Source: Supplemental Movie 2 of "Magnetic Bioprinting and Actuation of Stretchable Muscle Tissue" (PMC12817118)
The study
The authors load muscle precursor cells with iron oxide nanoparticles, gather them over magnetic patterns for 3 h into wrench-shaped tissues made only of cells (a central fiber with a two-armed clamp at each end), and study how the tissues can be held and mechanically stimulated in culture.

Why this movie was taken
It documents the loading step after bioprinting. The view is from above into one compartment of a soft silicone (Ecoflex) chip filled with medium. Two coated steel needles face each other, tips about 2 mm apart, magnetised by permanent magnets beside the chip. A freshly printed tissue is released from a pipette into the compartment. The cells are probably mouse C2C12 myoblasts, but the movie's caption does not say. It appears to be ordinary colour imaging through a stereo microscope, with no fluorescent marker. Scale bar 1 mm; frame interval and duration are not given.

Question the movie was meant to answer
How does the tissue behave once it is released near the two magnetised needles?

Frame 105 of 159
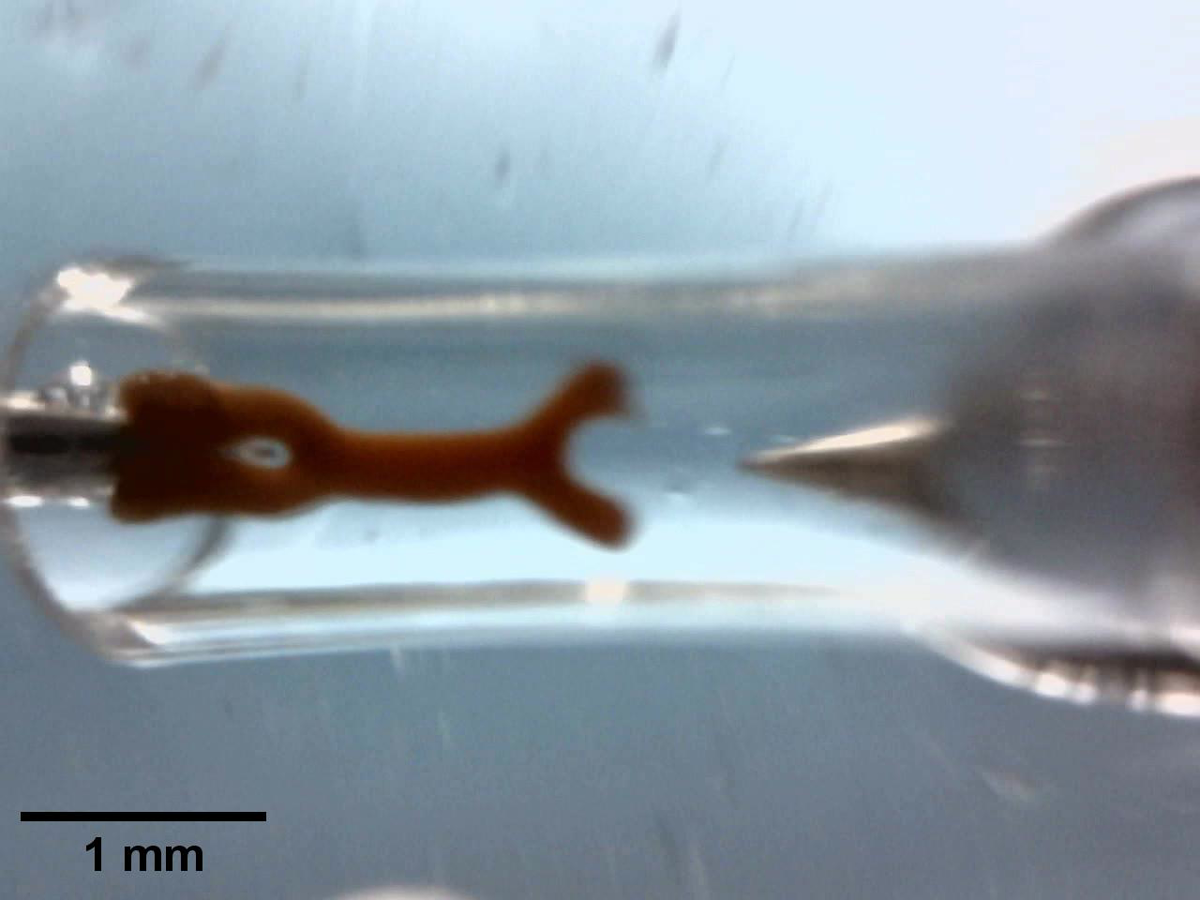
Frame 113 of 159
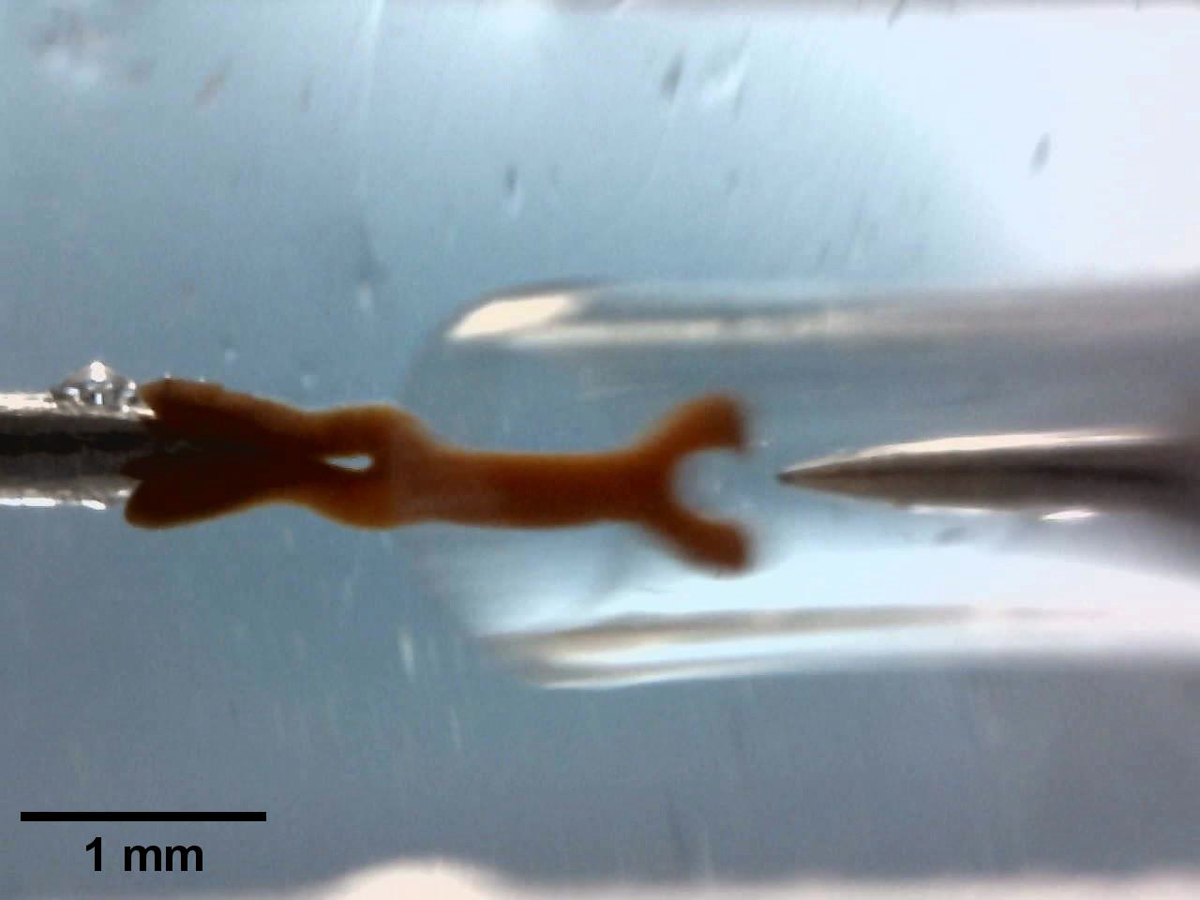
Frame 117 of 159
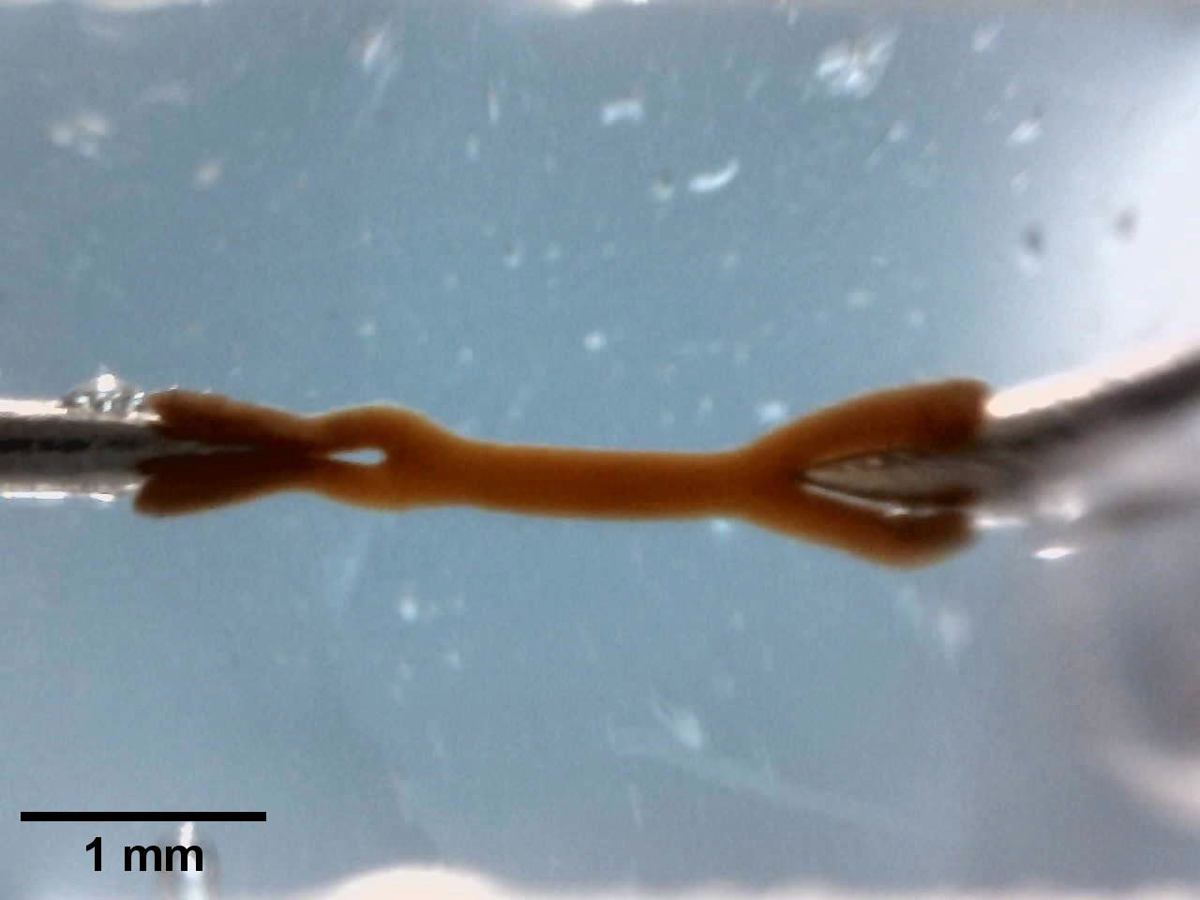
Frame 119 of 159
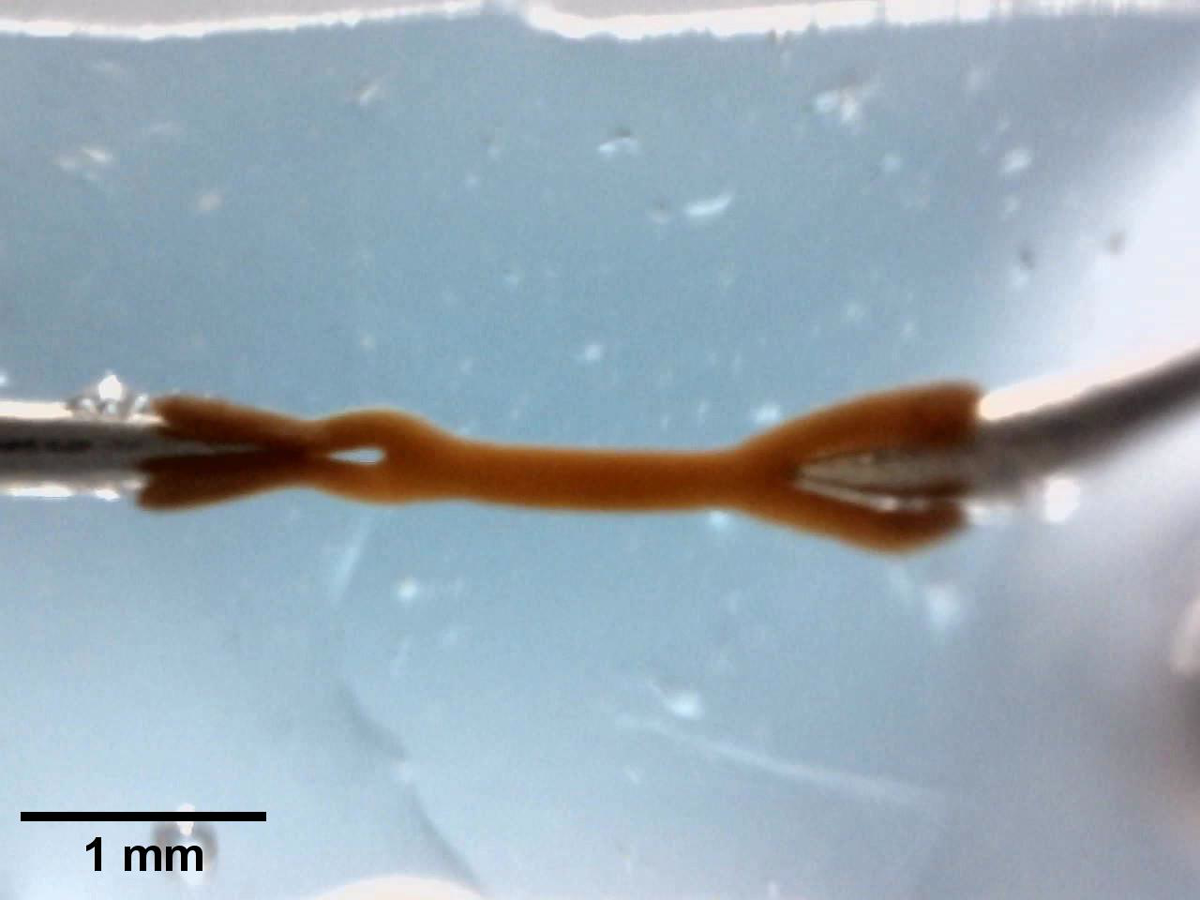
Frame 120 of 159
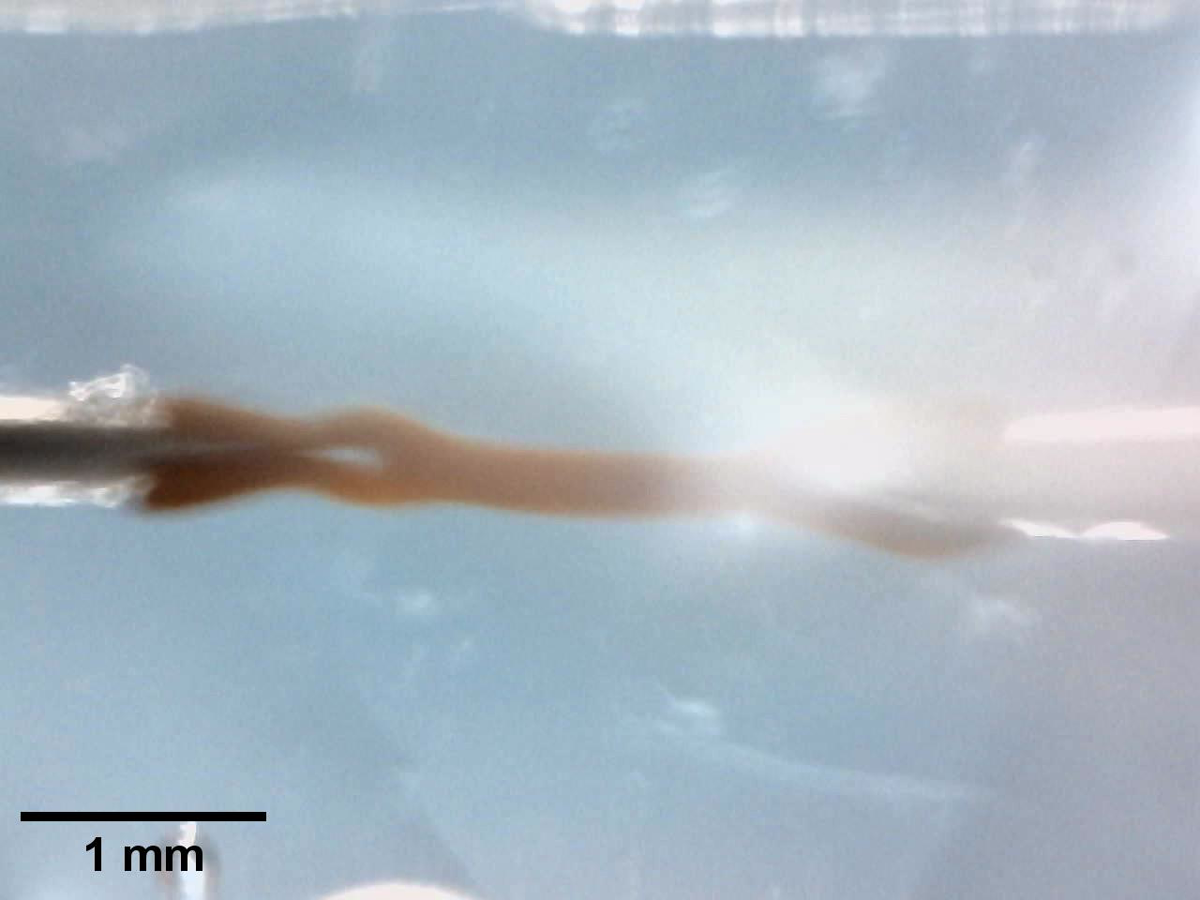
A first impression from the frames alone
The front clamp is not seated to its fork; its two collapsed arms become part of the bridge across the gap. Seen: at frame 105 the eyelet lies around or just behind the needle tip. By frame 113 it has moved roughly 0.3 mm away from the shaft while the arm ends stay almost in place. From 117 to 159 the pinch sits near the expected tip position and the eyelet about 0.15-0.35 mm beyond it. The rear needle tip, in contrast, reaches its fork. Inference: the fork-to-fork tissue (about 1.6 mm) is shorter than the roughly 2 mm gap, so the mismatch is taken up by the front arms, which lie together beyond the tip. The loaded unit would then be fiber plus paired arms, with the narrowest section at the pinch. That would be the likely place for strain concentration, failure or arm-to-arm fusion. The notes recorded the asymmetry but not the length mismatch or the base pulling off the tip.

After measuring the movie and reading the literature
First clamp slips partly off its needle
In the one loading filmed, the base of the first clamp slid about 0.3 mm off its needle tip while the pipette was being pulled away and stayed there, so two closed-up clamp arms, not only the muscle fiber, bridge part of the gap.

What is missing comes first. There is one loading event, seen from above. The tests that would settle cause and consequence (side view, different gaps, repeat loadings, stretching a tissue with an open eyelet) cannot be run on these files.

Within that one loading (1 of 1, at 1 of 2 clamps) the observation holds. A bump on the left needle served as landmark; the bare tip is 201-204 px from it and the gap is 2.07-2.09 mm. At frame 105 the clamp's fork is 207 px from the bump, level with the tip, and what looks like the tip is visible inside the eyelet. By 113 the fork is at 275 px, about 0.3 mm past the tip, while the arm ends have not moved. It stays there to the end. A brightness step near the pinch agrees with the predicted tip, although a narrower stripe profile was unclear. Refraction is unlikely: tip and eyelet are first seen through one wall, and the shift persists outside it.

The explanation is partly right. About 0.3 mm of arms plus about 1.74 mm of fiber fill the gap, as the reader's mismatch needs. But the slip falls in frames 108-113, as the pipette rim crosses the clamp base, before the rear clamp seats at about 116, and seating it moves the front fork no further. Pipette withdrawal is the likelier trigger, but magnetic pull on the rear arms acts at the same time, and the rim hides the base as it moves. The fiber seems to lengthen without thinning and was probably tilted, so no strain is claimed.

The predicted weak point is not supported: the pinch is as wide as the fiber (68 versus 65-68 px). In Movie 3, another mounted tissue without an open eyelet, stretching lengthens the fiber by 69% and the left clamp region by 26%. Clamp regions therefore stretch somewhat, and failure at an open eyelet stays untested.

The source paper prints this event as stills in Fig 3C without comment. Fig 8B day 0 shows the end state at one clamp of a human-cell tissue, making two tissues. Most of the 12 in Fig 3D look better seated, which speaks against a common fault, though resolution is low. The nearest other paper opened, PMC5596024, uses magnetic tips but no clamps.

What is new is small: a measured, timed slip in one tissue. It would matter if needle distance is used as fiber strain and seating varies; neither frequency nor effect is known.

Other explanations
1. Length mismatch pulls the base off when the rear clamp engages (first reader). For: final fork-to-fork about 1.74 mm against a 2.07 mm gap, rear seated and front not. Against: slip complete at 113, and seating the rear added none. A short tissue may still explain why the base never returned, and magnetic pull on the rear arms before contact is not excluded. About 30% as main trigger. Needed test, not possible here: loadings with gaps of 1.5-2.5 mm.

2. Refraction by the pipette wall. Against: at 105 tip and eyelet are seen through the same wall, and the shift persists outside it. About 5%.

3. Untilting of a tissue tilted in the pipette. For: rear clamp blurred and its arms foreshortened; fiber width does not fall as apparent length grows (63-68 px at 105, 65-68 px at 159). Likely explains much of the lengthening of fiber and arms, so no strain is claimed. About 10% for the slip itself.

4. Needle lies under rather than between the arms, so 'seated' is only a projection. Not excluded without a side view.

5. Pinch as weak point. Against: not narrower than the fiber. Movie 3: fiber thins 36 to 29 px and lengthens 316 to 534 px (+69%, fiber start to bulge), left arm end to fiber start 186 to 235 px (+26%). But the clamp region does lengthen too, and Movie 3 has no open eyelet, so failure at the pinch is untested, not refuted.

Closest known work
Nearest opened: PMC12817118 itself (keyword passages, Figs 1, 2, 3, 5, 8). Same: the event as stills (Fig 3C) and a similar end state in Fig 8B. Left as new: only the measurement, timing and reading of the slip, in one tissue.

Nearest other paper opened: PMC5596024 (parts read), embryoid bodies stretched between two magnetised microtips. Same: magnetic hold of labelled tissue between tips, with uniform strain mapped. Differs: no clamps or arms, glass between metal and tissue, no slip in the parts read.

Abstract openings only: PMC5597272 (magnetic stretching of spheroid tissues), PMC7181829 and PMC9126583 (post-anchored muscle and force methods); nothing on this event there. Searches on slippage and anchor failure returned mostly unrelated papers, so absence from print is weakly tested.

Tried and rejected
Pinch as narrowest section: width profile equals the fiber. True fiber stretch during loading: apparent 1.12 to 1.74 mm without thinning and with probable tilt, not claimed. Refraction: rejected, tip and eyelet seen together. Later creep: none over frames 122-159. Rear seating as the moment of slip: rejected by timing. Scoring clamps in Fig 3D: resolution too low. Narrow-stripe brightness profile for the tip: no clear step. One script stopped on an error for frames after 108 and was replaced; segmentation merges background at the edges from 125 on, so only eyelet values are used there. Not possible here: side view, matched gaps, repeat loadings, stretching a tissue with an open eyelet.

